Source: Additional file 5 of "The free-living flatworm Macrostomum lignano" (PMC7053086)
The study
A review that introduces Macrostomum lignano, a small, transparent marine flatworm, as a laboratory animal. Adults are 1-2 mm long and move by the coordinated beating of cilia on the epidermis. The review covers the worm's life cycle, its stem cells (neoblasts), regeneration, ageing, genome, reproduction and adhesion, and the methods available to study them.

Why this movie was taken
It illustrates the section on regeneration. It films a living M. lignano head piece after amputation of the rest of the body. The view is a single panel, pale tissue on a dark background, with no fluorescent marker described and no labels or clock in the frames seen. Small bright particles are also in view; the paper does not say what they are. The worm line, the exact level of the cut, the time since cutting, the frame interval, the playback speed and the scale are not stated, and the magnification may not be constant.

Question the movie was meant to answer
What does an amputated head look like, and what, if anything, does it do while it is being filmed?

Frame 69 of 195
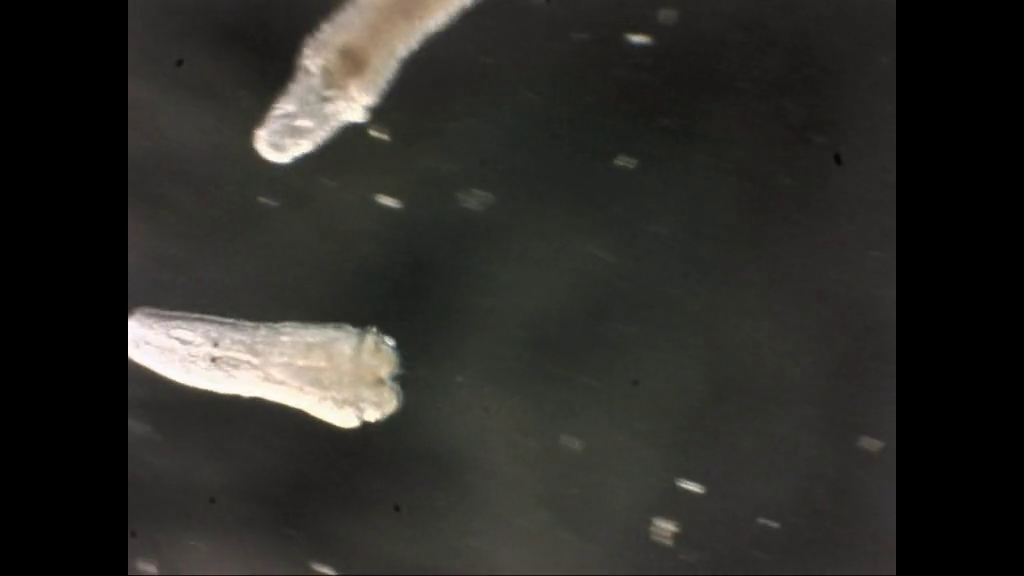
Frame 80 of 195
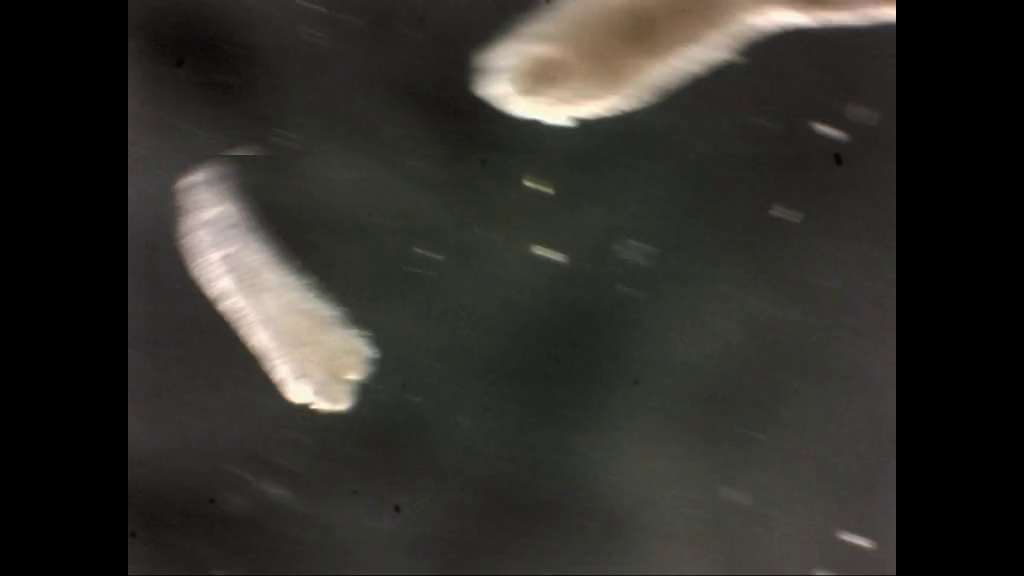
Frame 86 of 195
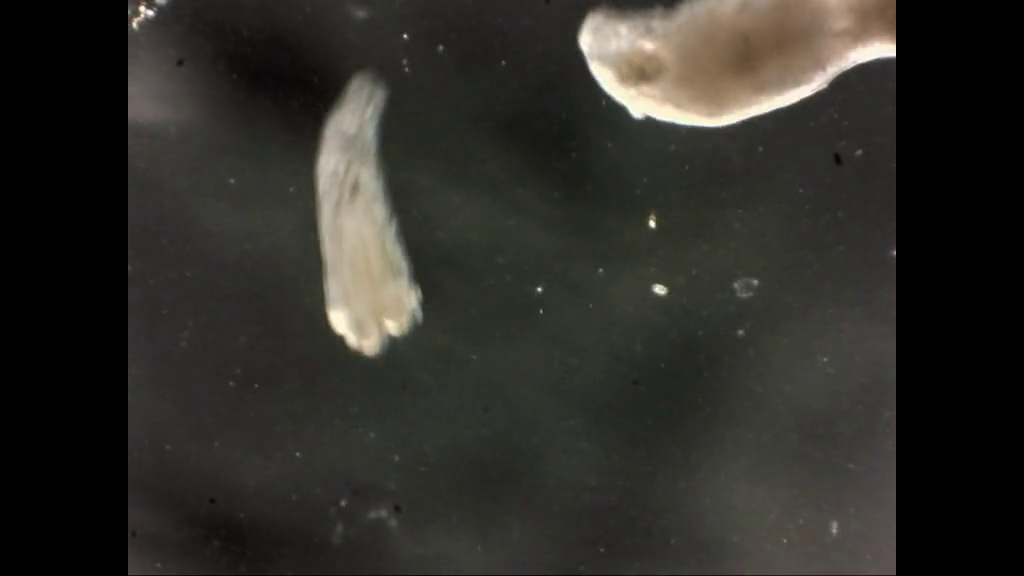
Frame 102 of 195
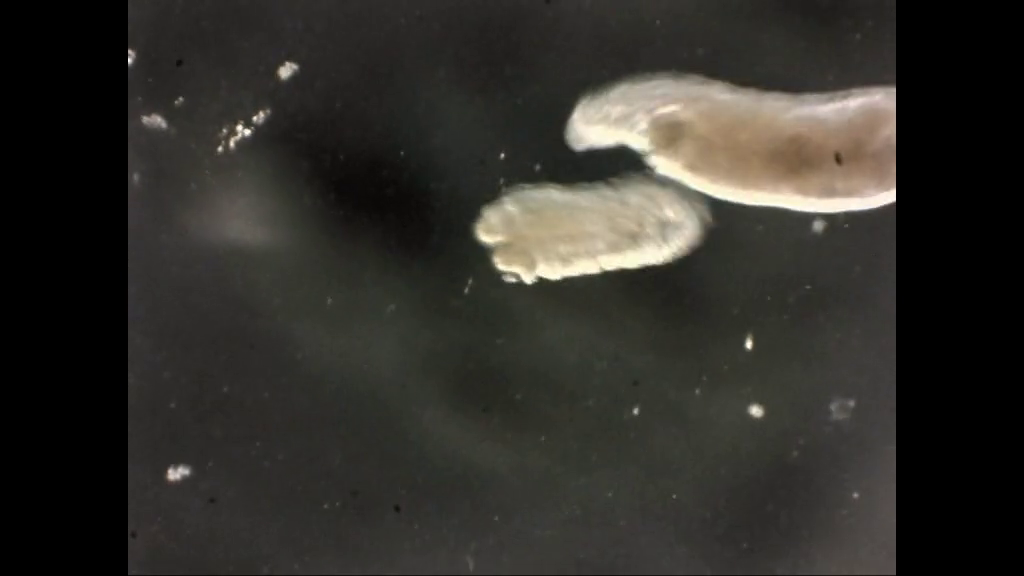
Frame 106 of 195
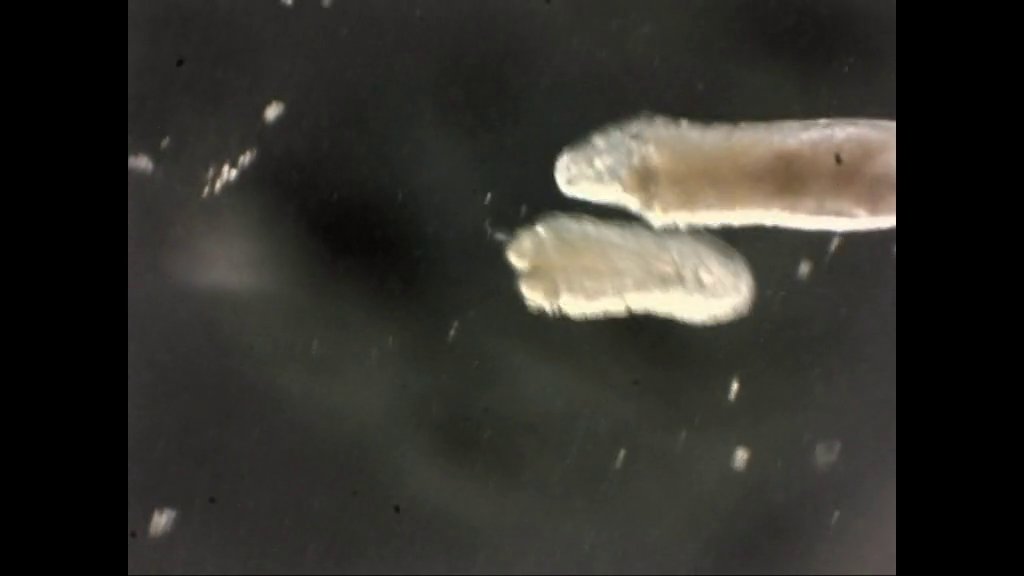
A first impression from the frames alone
A compact body carried at the front of the gut is left outside as a cohesive granular clump while the animal pulls back off it. Seen: a rounded, darker body sits at the front of the brown core from about frame 67 and travels with the animal. By about 109-115 it is nearly fixed among the particles while the front and core retract past it. It is exposed as bright granules with a paler mass at 115-117 and stays together, separated, at 127-128. Inference: the worm seems to disgorge a packaged bolus (diatom remains in mucus or gut lining?) by withdrawing the body from it, rather than by squirting it forward. Retraction could be the ejection mechanism itself. Expulsion of waste through a single gut opening is known in flatworms, but this sequence is not described in the background and follows contact with the severed head. The mouth is not resolved, so release beneath the body or through a wound remains possible.

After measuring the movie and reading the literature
Worm backs away from its gut waste ball
In one filmed event, a flatworm carrying a round ball, probably food remains, at the front of its gut pulled its head end back, and the ball stayed put on the dish as one clump rather than being squirted forward.

This is one event in one worm, and the step that matters most, the exit of the ball, is not resolved. No side view, granule identification or untouched control exists in these files.

The movie is presented as an amputated Macrostomum head, but a second, intact-looking worm with a brown gut enters from about frame 56. At the front of its gut sits a round brown ball. It stays there while the worm swims, bends and meets the severed head, so it is not debris lying on the dish, nor a bite of the severed head, which it meets only at about frames 95-99. The source paper's Fig. 2b shows a similar granular clump at the same place, labelled 'Eaten diatoms', and the legend of file 7 mentions rotating food particles in the gut lumen. A packed food ball in the gut is therefore normal.

After contact the worm draws back. In dish-aligned frames the ball first withdraws with the worm, up to frames 107-108, then stops. From 109 to 119 the camera is still and the ball's centre stays within x 643-647, while the gut front retreats from 700 to 780 and the head edge from about 582 to 697. Granules sharpen abruptly at 113-114 as the transparent head slides off them. The clump keeps its size (68 and 67 px at frames 119 and 128) and later holds its place beside a dish particle (frames 132-140). The first reader's sequence is correct: the separation comes from the body leaving the ball, not from the ball being shot away.

Some measurements fit less well. The ball is less brown than the gut core, the whole pellet is larger than the Fig. 2b clump, its centre drifts 10 px sideways while it is being uncovered, and a 7 px forward shift occurs in blurred frames 108-109. A particle stuck beneath the head or a small tear is unlikely but not excluded.

Whether retraction extracts the ball through the mouth, or gut and pharynx muscles expel it, is untested, as is touch as a trigger. None of the five other movies opened shows an egestion, and only two could have (others 17, 34, 35).

Biologically, oral egestion is expected with a blind gut, is stated for flatworms in a recent M. lignano paper and reviewed for schistosomes. I found no printed account of this manoeuvre in Macrostomum, but older literature is poorly covered. I rate it real and mostly ordinary, with a modestly interesting detail in the withdrawal.

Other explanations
1. Debris already on the dish that the worm passed over: about 3%. Against: the ball travels with the worm from frame 67.
2. Debris stuck beneath the head and shed: about 8%. For: it would travel too, the colour differs somewhat from the core, and it is not resolved in depth. Against: it sits on the gut axis at the Fig. 2b position.
3. Leak through a wound or tear: about 5%. No gap or continuing leak seen, the worm keeps its core and swims on; a small tear is not excluded.
4. Tissue taken from the severed head, or another source: about 4%. Against: ball present before contact.
Within the mouth-exit reading:
5. A forward squirt as the cause of separation: unlikely (about 5%), at most 7 px of forward motion, in blurred frames.
6. Touch by the severed head as trigger: undecidable. Contact at about 95-99, release at about 108-109, n = 1, no control.

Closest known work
Nearest opened: PMC12732829 (passages read), an M. lignano feeding/RNAi study stating that in most flatworms the mouth is also used to expel digestive waste, and invoking bidirectional flow and peristalsis in M. lignano. Same: exit route. Differs: no passage read describes a pellet, body withdrawal or timing.
PMC4133383 (passages read): schistosomes, lacking an anus, regurgitate gut waste by mouth; muscle movement drives a thin line up the oesophagus, rarely seen in vitro without a shock. Same: oral egestion. Differs: parasite, thin trickle, no retreat from a solid ball.
PMC7053086 (source, passages read): food clump in the gut, no egestion.
PMC4976874 (search abstract only): alcohol-induced planarian regurgitation; not opened.
Left as new: one filmed case in which the body withdraws from a stationary cohesive ball. Nine searches found no description of this in Macrostomum, but older turbellarian literature is largely outside this collection.

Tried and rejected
Camera motion: tested with particle templates, zero in the key interval. Frame duplication: explains identical frames 110/111. Dish debris: rejected because the ball travels with the worm. Colour match of ball to gut core: does not come out as a match, so an earlier statement that they share colour is withdrawn. Comparison with a bright clump elsewhere in the dish: uninformative, looser clump and a box dominated by background. Pellet offset across the 119-123 stage jump: not used because of blur. Playback speed is unknown, so no speeds or latencies are given. The mouth was not resolved in any frame viewed.

